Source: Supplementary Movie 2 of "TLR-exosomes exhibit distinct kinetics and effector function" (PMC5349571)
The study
The authors collect exosomes (vesicles of about 30–150 nm) from human ovarian cancer HEY cells, either unstimulated or treated with a Toll-like receptor agonist (LPS or poly(I:C), 'pIC'), and test what they do to other cells in culture and in mice, including how lymphatics handle them.

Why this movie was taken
It is an example recording from the lymphatic transport experiments. Exosomes from pIC-stimulated cells, labelled with PKH67 and the near-infrared dye IRDye 800CW, were injected intradermally at the tip of the tail of a living male Balb/c mouse about eight weeks old (10 µg dose). The view is the region of the draining lymph nodes (called sciatic in the legend, sacral in the methods), in one grey-scale near-infrared panel; brightness reports labelled exosomes. The legend places the dominant node below and the non-dominant one above (it writes 'vessel' for the latter, probably meaning node). Playback is 10X real speed; no clock, scale bar or frame interval is given.

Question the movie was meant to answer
Does the near-infrared signal in the draining node region change after injection, and if so when, where and how?

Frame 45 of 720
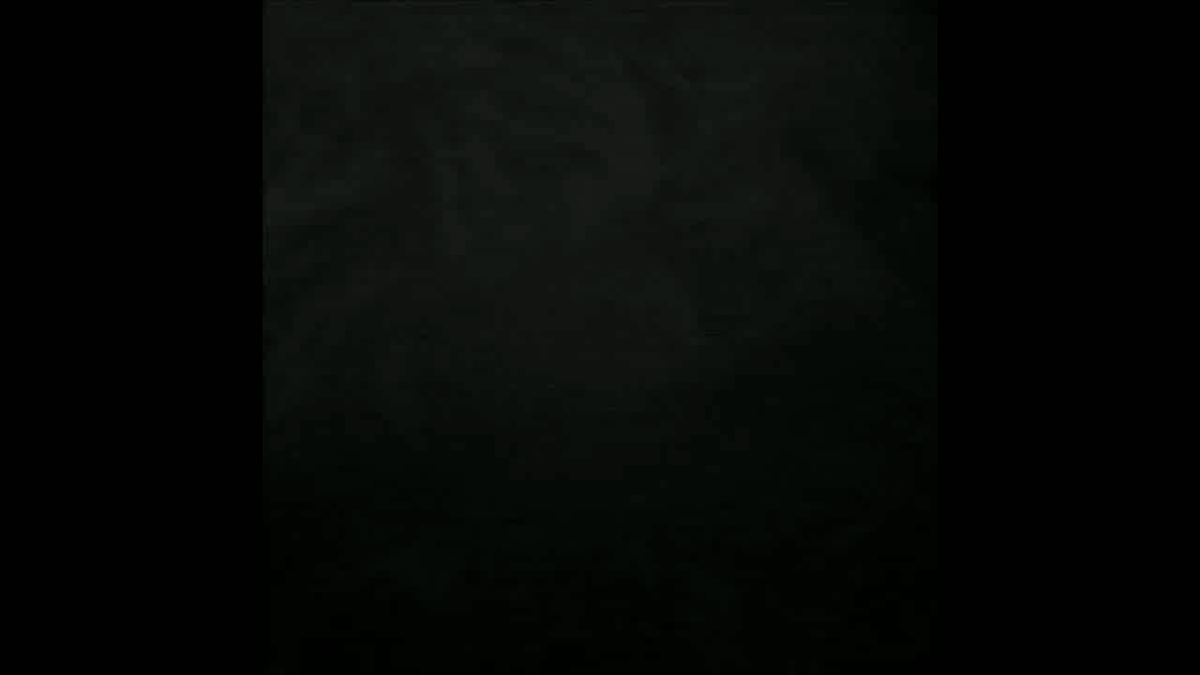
The lymphatics that drain the tail have not yet brought a detectable load of labelled exosomes to the nodes at its base. Only faint, diffuse near-infrared background comes from the tissue, with no vessel line or node-shaped focus in the wide view or the close-up. That background is very low until frame 43 and then jumps across the whole body surface at 45, too widely and abruptly for lymph delivery. Injection may not have happened yet, the exosomes may still be in the tail, or too few may have arrived to show through skin.

In the mouse tail, interstitial fluid enters blind-ended initial lymphatics through flap-like junctions between endothelial cells; in culture, lymphatic endothelium also carries exosomes across actively [PMC4834495]. Collecting vessels then move lymph toward the body: their muscle contracts rhythmically, and valves prevent backflow. In the draining nodes, lymph enters the subcapsular sinus, where macrophages can capture particles before the fluid passes on.

The 10 µg intradermal dose at the tail tip tests this route with exosomes from pIC-stimulated HEY cells. Packets of pumped lymph should make a feeding vessel brighten and dim, but a node that keeps its load should instead rise in steps. The two nodes may fill unequally, because the paired tail collectors often differ in flow [PMC3744037]. IRDye reports the label, so any dye freed from vesicles would look the same.

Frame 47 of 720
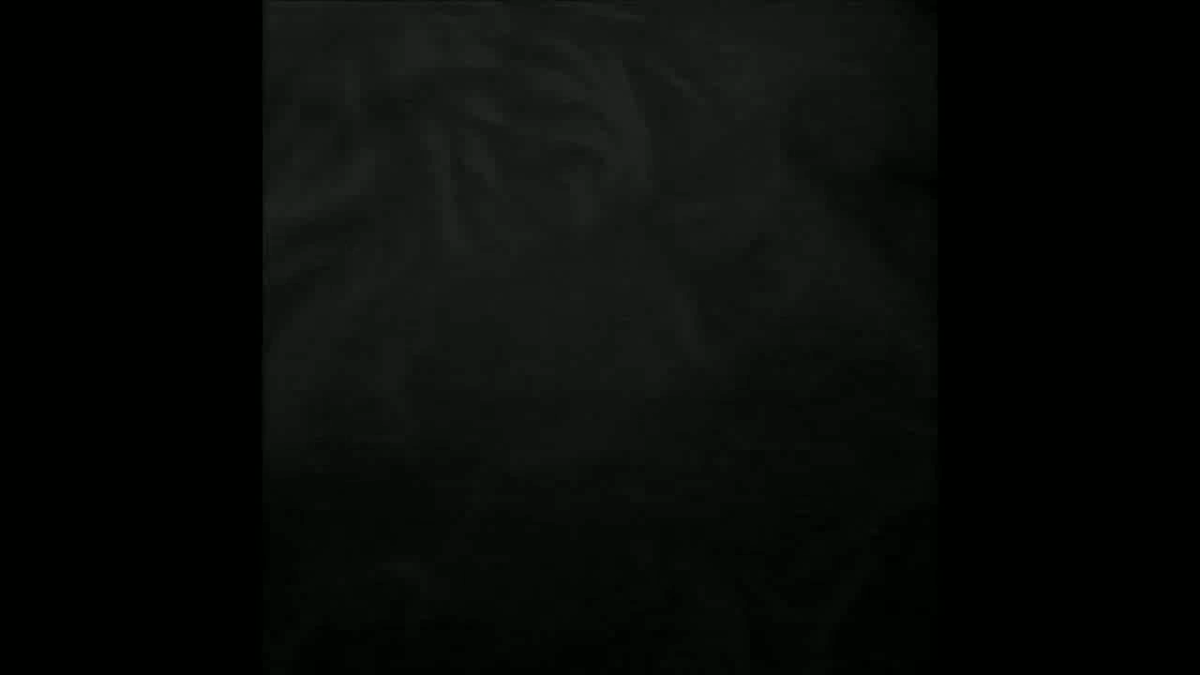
The draining nodes still show no sign of labelled exosomes, and nothing here points to lymph delivery. The whole field brightens further and evenly, bringing out the folds of the skin or fur over the tail base, but no node-shaped focus or advancing vessel line appears. Lymph arriving through a collecting vessel should light a narrow path or a discrete node first. Exosomes leaking into the blood could raise the whole region, but probably over minutes rather than across two neighbouring frames. The likelier cause is a change in illumination, camera gain or display acting on tissue autofluorescence and leaked excitation light: this is the second half of one jump, which lifts the tissue background about fourfold between frames 43 and 47.

This weakens my earlier reading: the stretch before the jump was so dim that its lack of node signal says little about whether exosomes had arrived. The faint streaks now visible follow surface creases, so I would not read them as filled lymphatics.

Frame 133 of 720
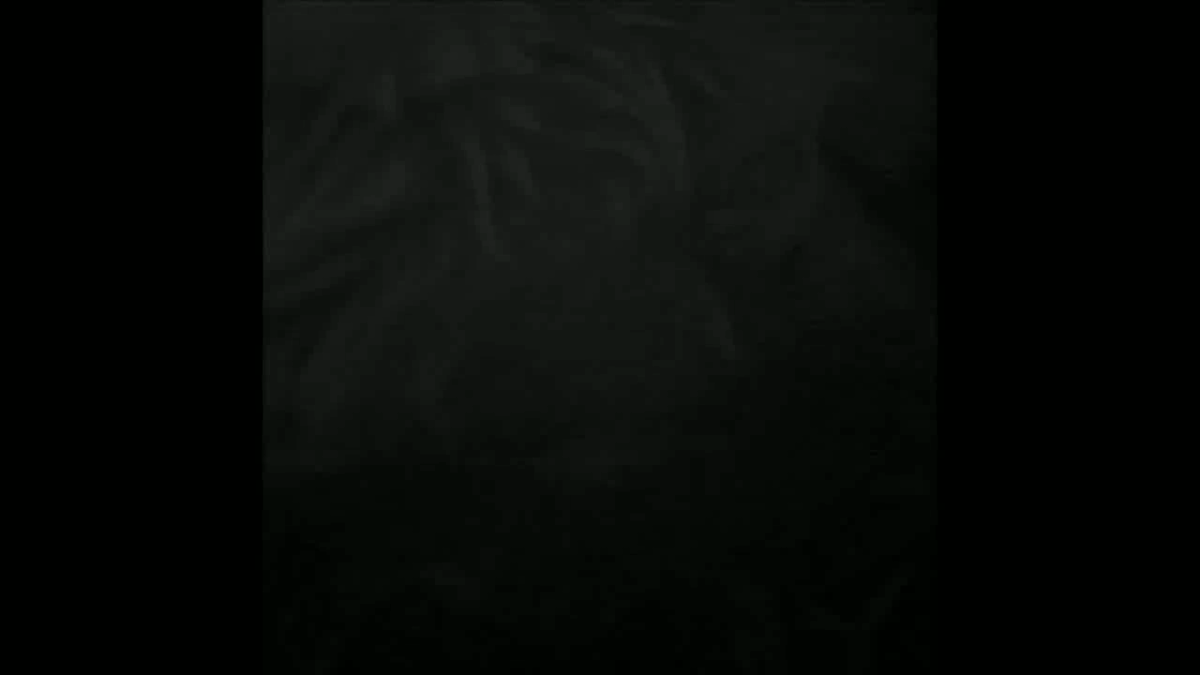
The draining nodes still receive no detectable labelled exosomes: no focus or vessel line rises above the faint background at either expected node site. The background dips by about a fifth near frame 61 and recovers, but otherwise holds the level reached at 47, so that brightening was a lasting change of illumination, gain or display rather than a signal from the mouse. That makes this stretch a usable baseline, although weak signal could still be hidden under the skin.

The mouse moves in two quick shifts, near frames 61–69 and 101–105, and lies still between and after them. Each time its skin or fur creases travel together with their pattern largely preserved; lymph filling a collector would instead advance along one path while its surroundings stayed put. The animal is probably settling or being moved as its tail is handled, perhaps for the injection, but the frames cannot show whether that has happened. If it has, the vesicles may still be in the tail dermis or its collectors, short of the nodes.

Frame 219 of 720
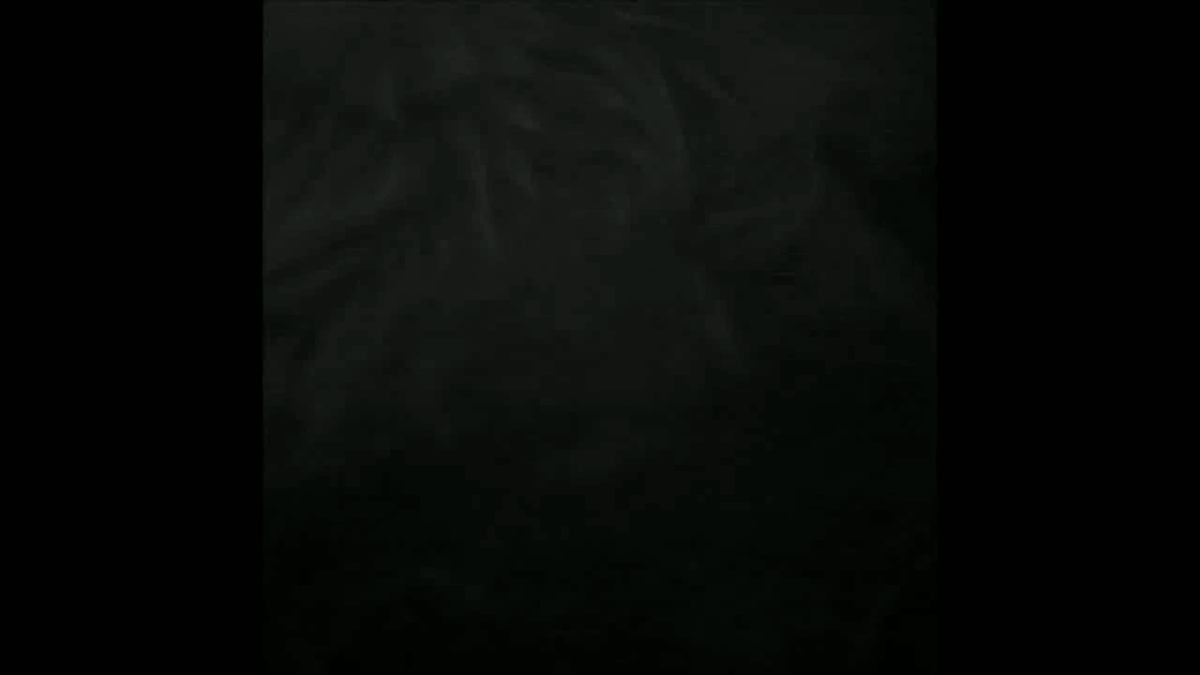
The draining nodes still hold no detectable labelled exosomes, so over this interval the lymphatics have not delivered a visible load. A very faint, ill-defined patch lies near the lower edge of the lit body surface, roughly toward where the dominant node is expected. It was already hinted at in frame 133, though, and it waxes and wanes no more than the surrounding background. I would not call it node filling: captured vesicles should build a lasting focus, and a pumped packet of lymph should brighten well above its surroundings. A skin contour or compression could produce this patch.

The mouse now lies nearly still, with its skin or fur creases holding their places, which makes a slow, local rise easier to recognise. If injection has taken place, the vesicles are probably still in the tail dermis or its collectors, or too few have reached the nodes to show through skin.

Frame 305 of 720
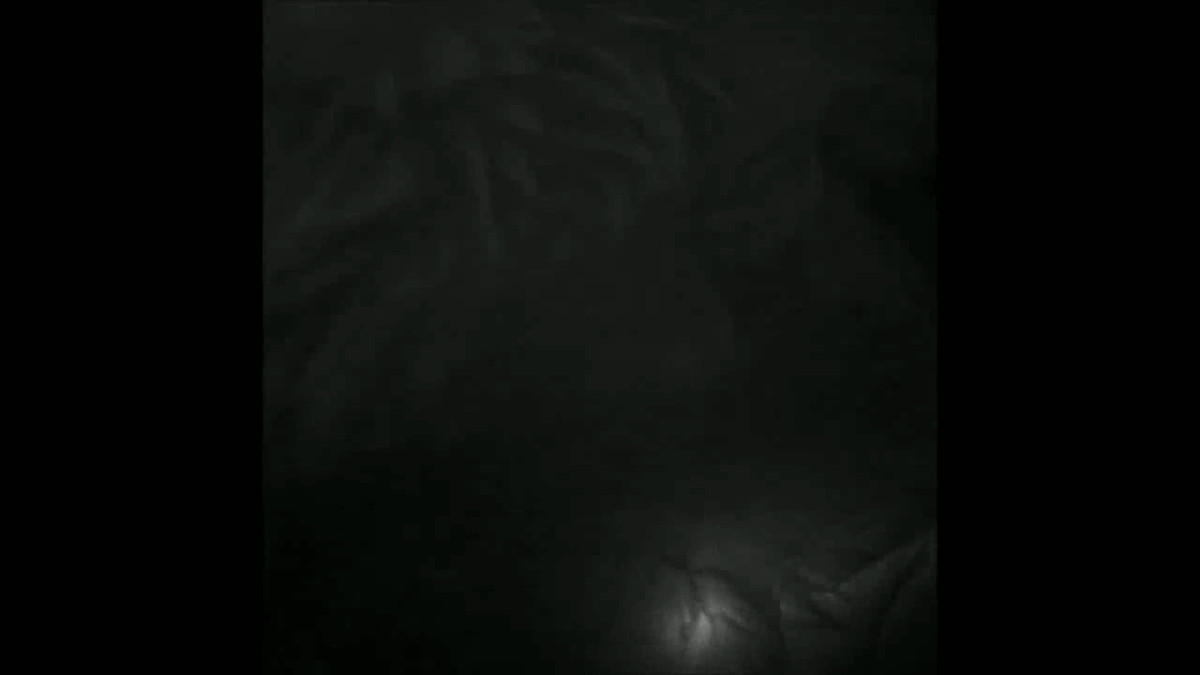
Collecting lymphatics have begun pumping labelled exosomes into the draining basin, most likely the dominant node, in separate packets. A faint focus emerges low in the view around frames 225–233, where the legend places that node, and stays in place. It brightens in steps, near 233–241, 257–267 and 277–287, with near-flat stretches between, and a further, larger step is under way from 301. Skin away from the node does not step, so this is local arrival rather than flicker. Because each gain is kept, the node holds label between packets, whether captured by sinus macrophages or simply filling the sinuses.

Beside the node, a streaked area running to the edge of the body brightens and dims out of step with it: it peaks near 257, 277–279 and 303, each time just before or as the node jumps, and falls while the node rises. A feeding collector that fills and then empties into the node would do this. Creases lit only by the node's glow should not dim as the node brightens. The dark lines are probably skin folds over that lit vessel; a body movement repeated before each step is a weaker alternative.

The non-dominant site above shows only a barely detectable spot from about 285.

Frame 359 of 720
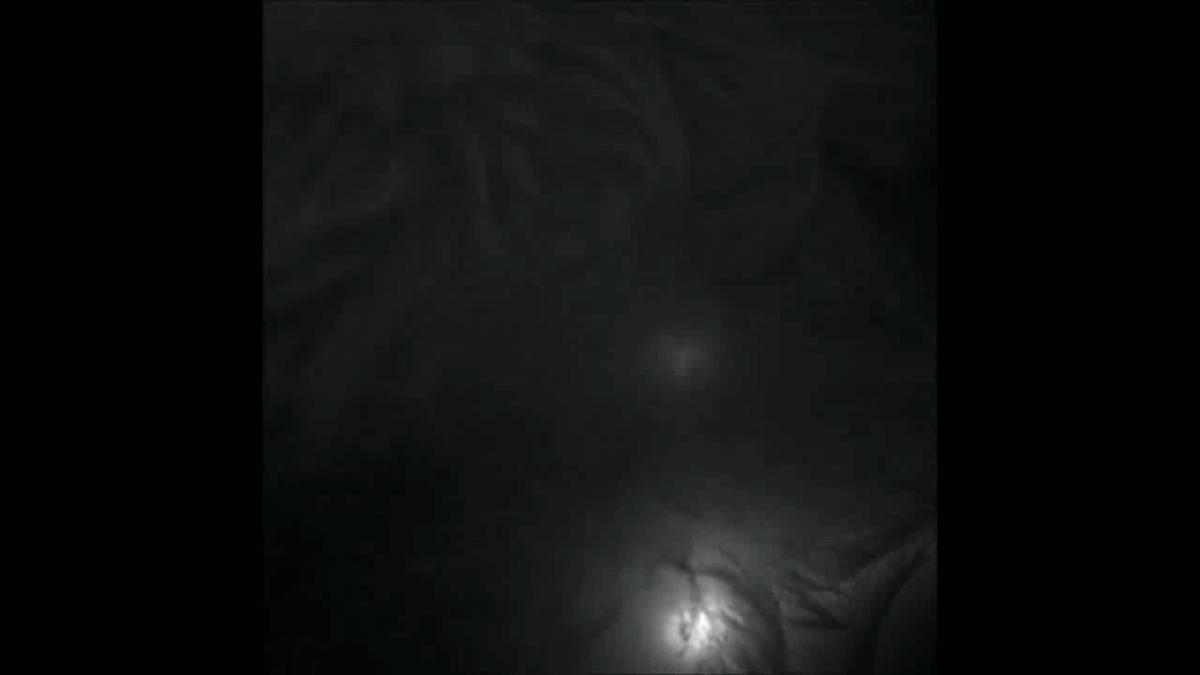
Labelled exosomes are now reaching a second site, most likely the non-dominant node, while pumped packets keep filling the dominant node. The second focus, barely detectable at 305, is discernible by 309–317 and strengthens through 359 above the dominant node without shifting. Scatter from the dominant node should fade smoothly with distance, so this isolated spot probably has its own source of label. The paired tail collectors may carry unequal shares, with the weaker stream crossing the detection threshold later; a slower route would also explain the lag. Overflow from the first node is possible, but no lit vessel joins the two.

The dominant node makes two large jumps, at about 301–313 and 335–347, separated by a near-plateau. The streaked area beside it swells before each and falls back as the node rises, peaking near 303 and 339. This supports my reading of a feeding collector that loads and then discharges into the node, seen through skin folds whose pattern stays fixed. The area also keeps more glow after each cycle, as expected from the brighter node nearby or from label remaining in the vessel. The non-dominant node rises more smoothly at this stage, perhaps because its packets are small.

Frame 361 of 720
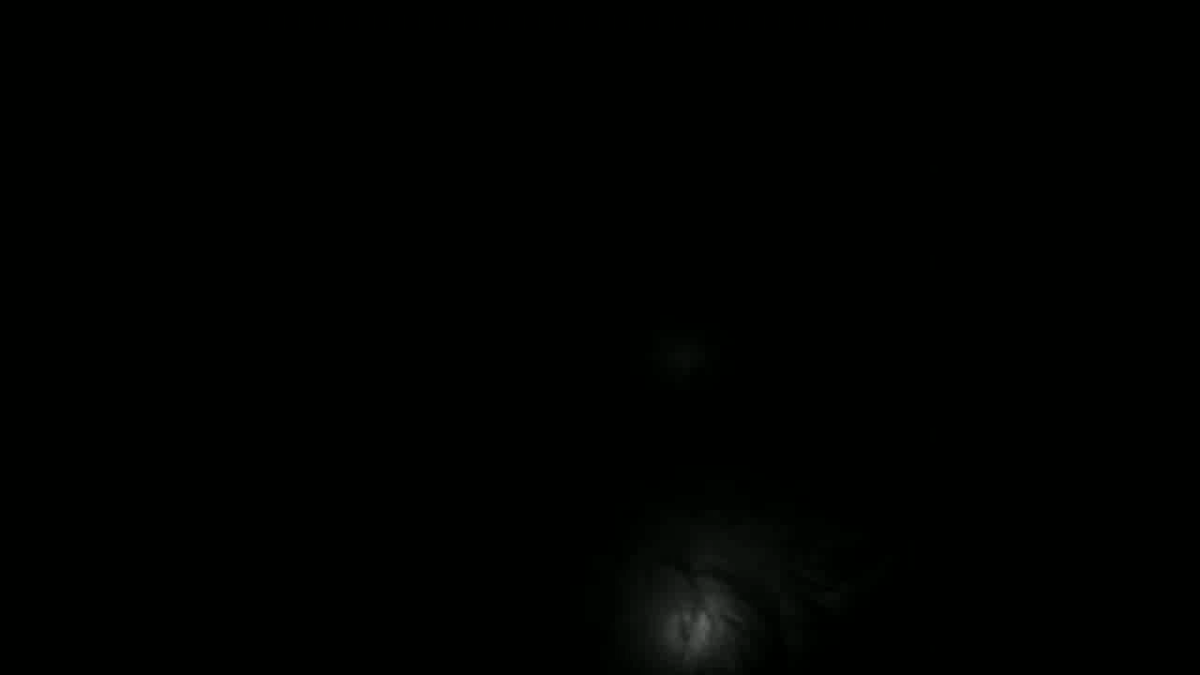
Both nodes have most likely kept their labelled exosomes. Signal drops abruptly between frames 359 and 361 in the dominant node, the non-dominant node and the tissue background alike. Lymph leaving through efferent vessels, or macrophages breaking down vesicles, could not darken two separate nodes and unlabelled tissue together so fast. The change follows one rule everywhere: brightness is scaled to about two fifths, and everything near the old tissue level is cut to black. A change of display range, or of exposure with background removal, therefore explains it, perhaps made because the dominant node's core had reached the display limit.

Both foci stay in place, and the dark creases still cross the dominant node, so the mouse has not moved appreciably. The non-dominant node remains just detectable, supporting its reading as a real, weaker store of label; it looks especially faint because part of its signal now falls below the cutoff. The streaks beside the dominant node darken with everything else, which says nothing about the collector I place there. Further filling must be judged from this new baseline, with gains in dim places looking proportionally too large.

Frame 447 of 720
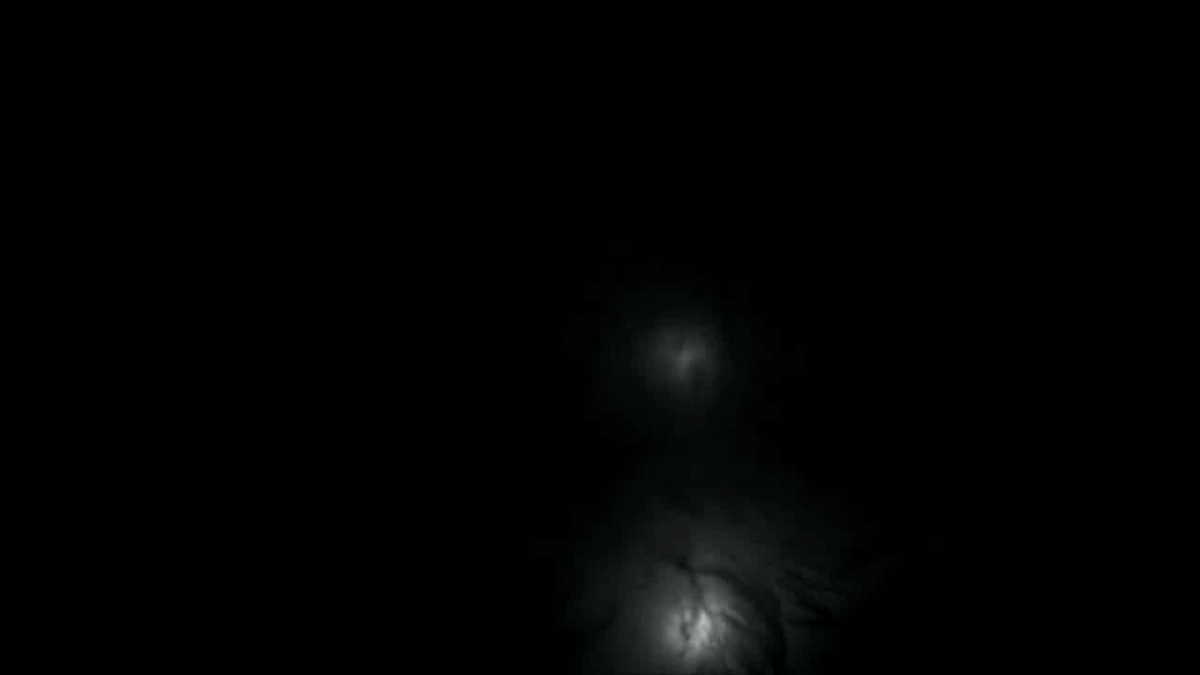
Lymph is still delivering labelled exosomes to both nodes in packets, and the non-dominant node is now gaining proportionally faster. The non-dominant node goes from barely detectable to a distinct core with its own halo. The cutoff at 361 exaggerates this; allowing for it, its signal grows about fourfold while the dominant node's grows nearly twofold, and in absolute terms the dominant node still gains at least as much. A simple gain increase would scale both alike, so this difference favours real arrival.

Both nodes rise in steps, near frames 363–369, 401–413 and 439–447, holding their level in between. The streaked area beside the dominant node again swells around 403–407 and dims as the node fills, as it does near 440, which fits repeated loading and emptying of its feeding collector. That both nodes step together suggests a shared drive: collectors supplied in common from the tail, or one movement or handling event that pushes lymph along both. Overflow from the dominant node would be expected to lag, but could be too quick to separate here. The faint glow between the nodes is diffuse, with no vessel line.

The tail dermis is probably still acting as a depot, and each gain is kept, though sinus filling still cannot be separated from macrophage capture.

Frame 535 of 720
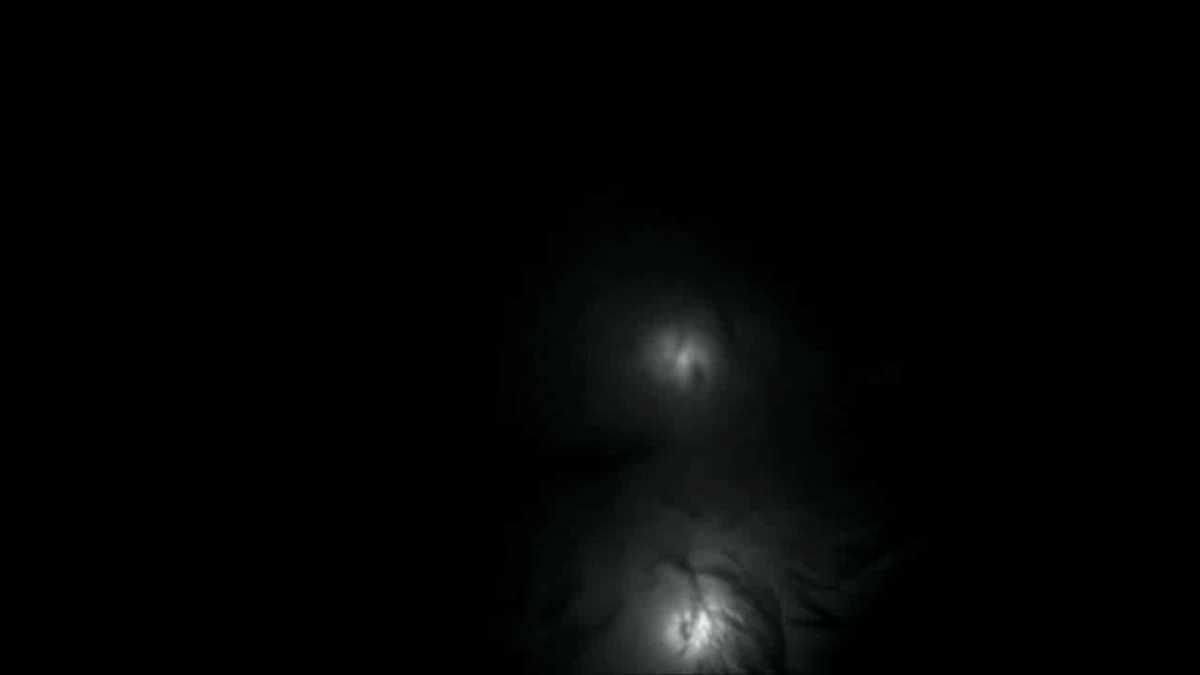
Pumped lymph keeps loading both nodes with labelled exosomes, and the non-dominant node still shows the larger relative gain. Its core roughly doubles in brightness between 447 and 535 without moving, while the dominant node's core brightens by about a third and its halo spreads. The tail depot therefore has probably not run out, and inflow still exceeds loss at both sites.

The rise comes in smaller, more closely spaced steps than before. Both nodes step near 475–480 and 505–515, and the streaked area beside the dominant node brightens before these and falls back, as if its collector were still discharging. Both nodes then change little from about 520 to 535, one of the holds between packets. The dominant core is close to the display's upper limit, which could hide some continued filling.

The tissue between the nodes also brightens, but diffusely. The dark band beside this gap and the dark notch over the non-dominant node hold their places, so they are probably skin folds or creases made visible by scattered light rather than vessels. No lit collector joins the nodes. Their shared steps point to linked supply or a common push rather than slow overflow from one to the other, though a deep connection could be hidden.

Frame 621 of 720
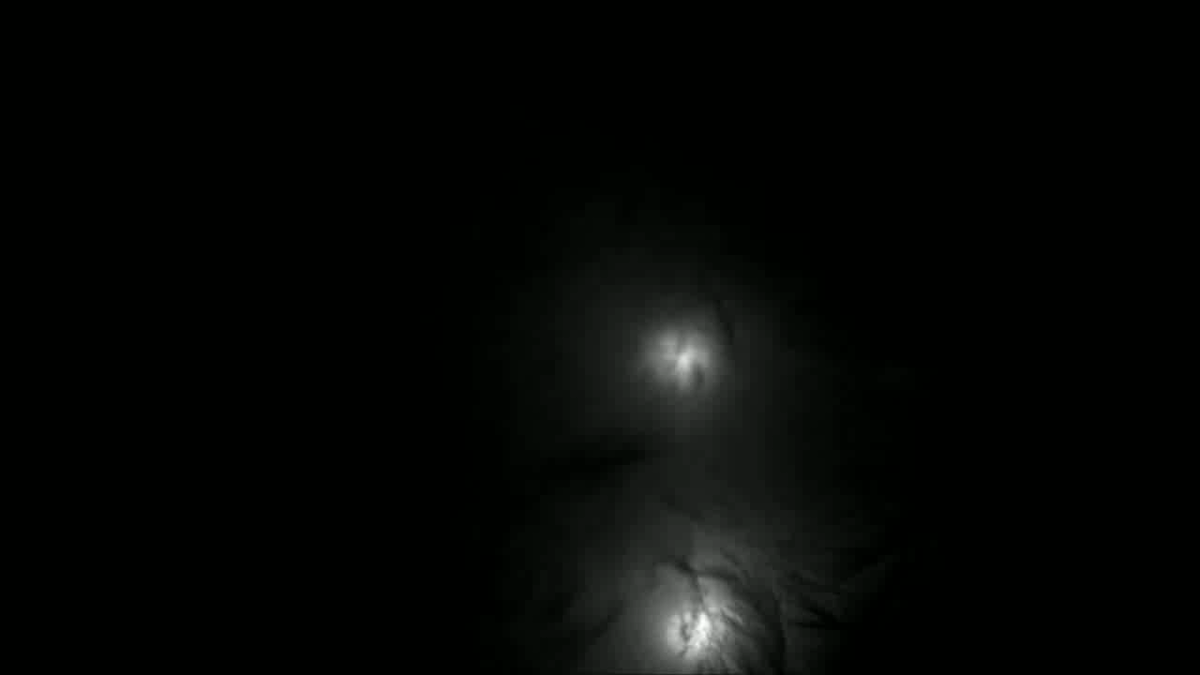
The non-dominant node is still taking up labelled exosomes, while the dominant node has nearly levelled off. The core of the non-dominant node brightens by almost half from 535 to 621 and its halo widens, without a shift in position. It rises steadily at first, then in two clear steps near 575–587 and 605–613 with a flat stretch between them, so its collector is probably still delivering packets. The dominant node takes one more small step, near 553–561, and then holds. The tissue just around its core, which is well below the display limit and so a fairer gauge, gains only about a tenth, nearly all in that step. Inflow to this node may now be close to loss through outflow and label breakdown, or its share of the tail depot may be running down.

Because the non-dominant node steps up while the dominant one holds, a change in gain or illumination is unlikely. It also means the two no longer receive label together, which favours a separate late supply to the non-dominant node. Overflow from a full neighbour remains possible, but the tissue between them shows only diffuse glow and no lit vessel. The lack of any clear fall in either node fits retention, though continued supply could also sustain it.

